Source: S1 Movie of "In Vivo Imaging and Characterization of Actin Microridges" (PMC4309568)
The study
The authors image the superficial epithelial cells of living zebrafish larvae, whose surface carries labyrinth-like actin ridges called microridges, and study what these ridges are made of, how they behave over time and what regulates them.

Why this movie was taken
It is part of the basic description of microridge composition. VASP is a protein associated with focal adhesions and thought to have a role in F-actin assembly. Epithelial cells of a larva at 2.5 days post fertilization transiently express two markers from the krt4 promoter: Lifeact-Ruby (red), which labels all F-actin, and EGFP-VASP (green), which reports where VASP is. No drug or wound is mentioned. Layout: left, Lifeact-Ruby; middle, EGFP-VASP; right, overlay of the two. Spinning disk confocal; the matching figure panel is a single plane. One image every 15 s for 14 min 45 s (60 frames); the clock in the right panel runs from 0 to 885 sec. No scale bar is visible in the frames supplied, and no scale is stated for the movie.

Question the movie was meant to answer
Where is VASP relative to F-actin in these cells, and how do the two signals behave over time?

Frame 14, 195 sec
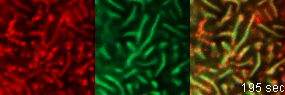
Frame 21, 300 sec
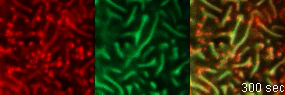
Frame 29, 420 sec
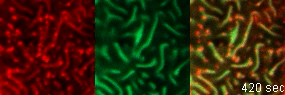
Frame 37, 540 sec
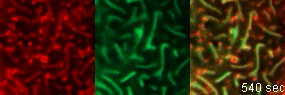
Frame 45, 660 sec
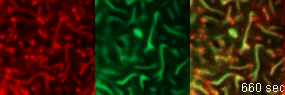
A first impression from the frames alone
VASP separates sideways from ridge actin and pools in a spindle as the ridge is dismantled. Seen: EGFP-VASP builds up at the branch point and swells into a broad spindle by 345-420 sec while the shaft above it dims. Over the same period Lifeact does not rise under the spindle. By 405-480 sec it lies as a row of beads along the spindle's flank. Everywhere else VASP roughly follows ridge actin, so this is the clearest break between the two markers. Inference: VASP released from a disassembling ridge may be held on membrane or by scaffold partners, or may form a dense assembly, instead of dispersing. Alternatively, the spindle may contain actin that Lifeact reaches poorly. The background's model of VASP simply decorating F-actin does not predict a VASP pool left behind while actin goes.

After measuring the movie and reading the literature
VASP-rich patch grows where a skin ridge breaks
In one event in one film of a living zebrafish larva's skin, the actin-regulating protein VASP built up into a wide patch on a surface ridge that was breaking up, while the actin marker beneath rose only slightly.

The tests that would decide this (a second actin probe, z-stacks, FRAP) cannot be run: only this movie carries VASP, and this is one event.

Microridges are actin folds on zebrafish skin cells. The reader saw EGFP-VASP swell into a spindle as a ridge broke up, without Lifeact rising beneath it.

The core of that is real. Panels register to 0.3 px and green never saturates. In a fixed window on the core, VASP goes from 1.04 to 1.76 while Lifeact goes from 0.57 to about 0.65. The Lifeact/VASP ratio falls into the lowest 1-6% of ridge pixels at frames 26-38, and the red peak lies on the left flank, 3-5 px from the green.

Four measurements cut against the reading. Lifeact does not leave the core: it stays at 0.77 inside against 0.28 outside, as on the same shaft before swelling, where the ratio was already low. With the flank included, Lifeact in the box rises 37% against 44% for VASP. In the fading upper shaft VASP falls but Lifeact rises, the reverse of actin being dismantled there. And the flank beads may belong to red material moving in from a neighbouring ridge, so peeling is unproven.

Nor is the event unique. Of 11 wide VASP patches with a pre-period, 5 gained strongly, and Lifeact lagged in 5 of 5, though choosing patches by VASP favours this. This spindle is the strongest of a series.

Seen: VASP accumulates beyond Lifeact, and the patch lasts to the end of the film. Untested: its cause, its source and its effect on the ridge. Raw VASP along the ridge is nearly conserved, but not after bleach correction. Growth precedes most of the lower shaft's loss.

Best explanation, inferred: a remodelling ridge widens into an actin-bearing patch in which overexpressed VASP is concentrated. A VASP assembly without much actin, poor Lifeact access, and a height change in the single plane remain open; green sharpness does drift down while red does not.

The source text reports Lifeact puncta without VASP. Fig. 1F shows similar VASP-rich patches, uncommented. The nearest paper describes actin clusters linked to microridge rearrangement (PMC10238495), without VASP. What is left as new is a VASP excess in one such patch: a modest lead.

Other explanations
1. VASP-dense assembly or membrane/scaffold-held pool largely independent of F-actin (about 15%). For: VASP +0.72 against Lifeact +0.06-0.09 in the fixed core; compact patch outlives the ridge. Against: Lifeact never drops to surround; no actin shell, since a right-hand red bump is -2 to +6 grey levels of 100 and changes sign; the late patch is angular. Untested: FRAP, membrane marker.
2. Lifeact under-reports this actin, or competes with overexpressed VASP (about 10%). For: one actin probe only, overexpression. Against: Lifeact labels neighbouring ridges. Untested.
3. Height or focus change in a single plane, possibly with axial colour offset (about 14%). For: no z-stack; about 3.7 px y drift; green sharpness declines while red does not. Against: VASP in the patch brightens while green generally dims and blurs; the neighbouring ridge stays resolved.
4. Channel misregistration, saturation or splice: rejected, under 1%.
5. (Concerns the beads only, not exclusive with 1-3.) The flank beads are VASP-free red puncta or material of a neighbouring ridge, not actin peeled from this one. For: red material moves in from the upper left over the same time (rows 18-24); such puncta are all over the cell. Against: puncta sit on this ridge's branch point from f14. Open; it undercuts 'separates sideways'.

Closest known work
Nearest: PMC10238495 (opened): in UtrCH-labelled zebrafish microridges, transient high-intensity actin clusters accompany local growth, shrinkage and rearrangement. Same cell type and stage; no VASP imaging. Left as new: that VASP accumulates in such a remodelling patch out of proportion to Lifeact.
PMC4309568 (source, opened): same movie; VASP on ridges and Lifeact-only puncta, not growing VASP patches.
PMC6704121 (opened, passages): microridges as Arp2/3-dependent F-actin networks; cites VASP as a component.
PMC4543927 (opened, passages): Lamellipodin clusters VASP and tethers it to filaments; a possible mechanism, not in skin ridges.
PMC11009352 (opened, passages): VASP droplets organise actin into shells or rings in vitro and in simulation; no such shell here.
PMC3972149 (opened, passages): drug-induced VASP clumps in melanoma cells that gather first and then co-localize with actin aggregates; similar sequence, different cause and cell.
PMC13674344 (opened; no match for VASP or Lifeact).

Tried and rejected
Channel shift, saturation, splice: rejected. Actin shell around a VASP droplet: no consistent right-hand red line. 'Everywhere else VASP follows actin': came out against; other wide patches reach ratio 0.44 and VASP outgrows Lifeact in 5 of 5 strong gains. In a window test, VASP rose strongly with flat Lifeact in 475 of 1,454 window-times, grouping to 9 sites, this one the largest (windows fixed in space, so ridge movement contributes). Actin loss under the spindle: not found. VASP conservation: depends on bleach correction. Later actin catch-up: weak (frames 59-60 go back down). Measuring Fig. 1F: image not available to scripts.

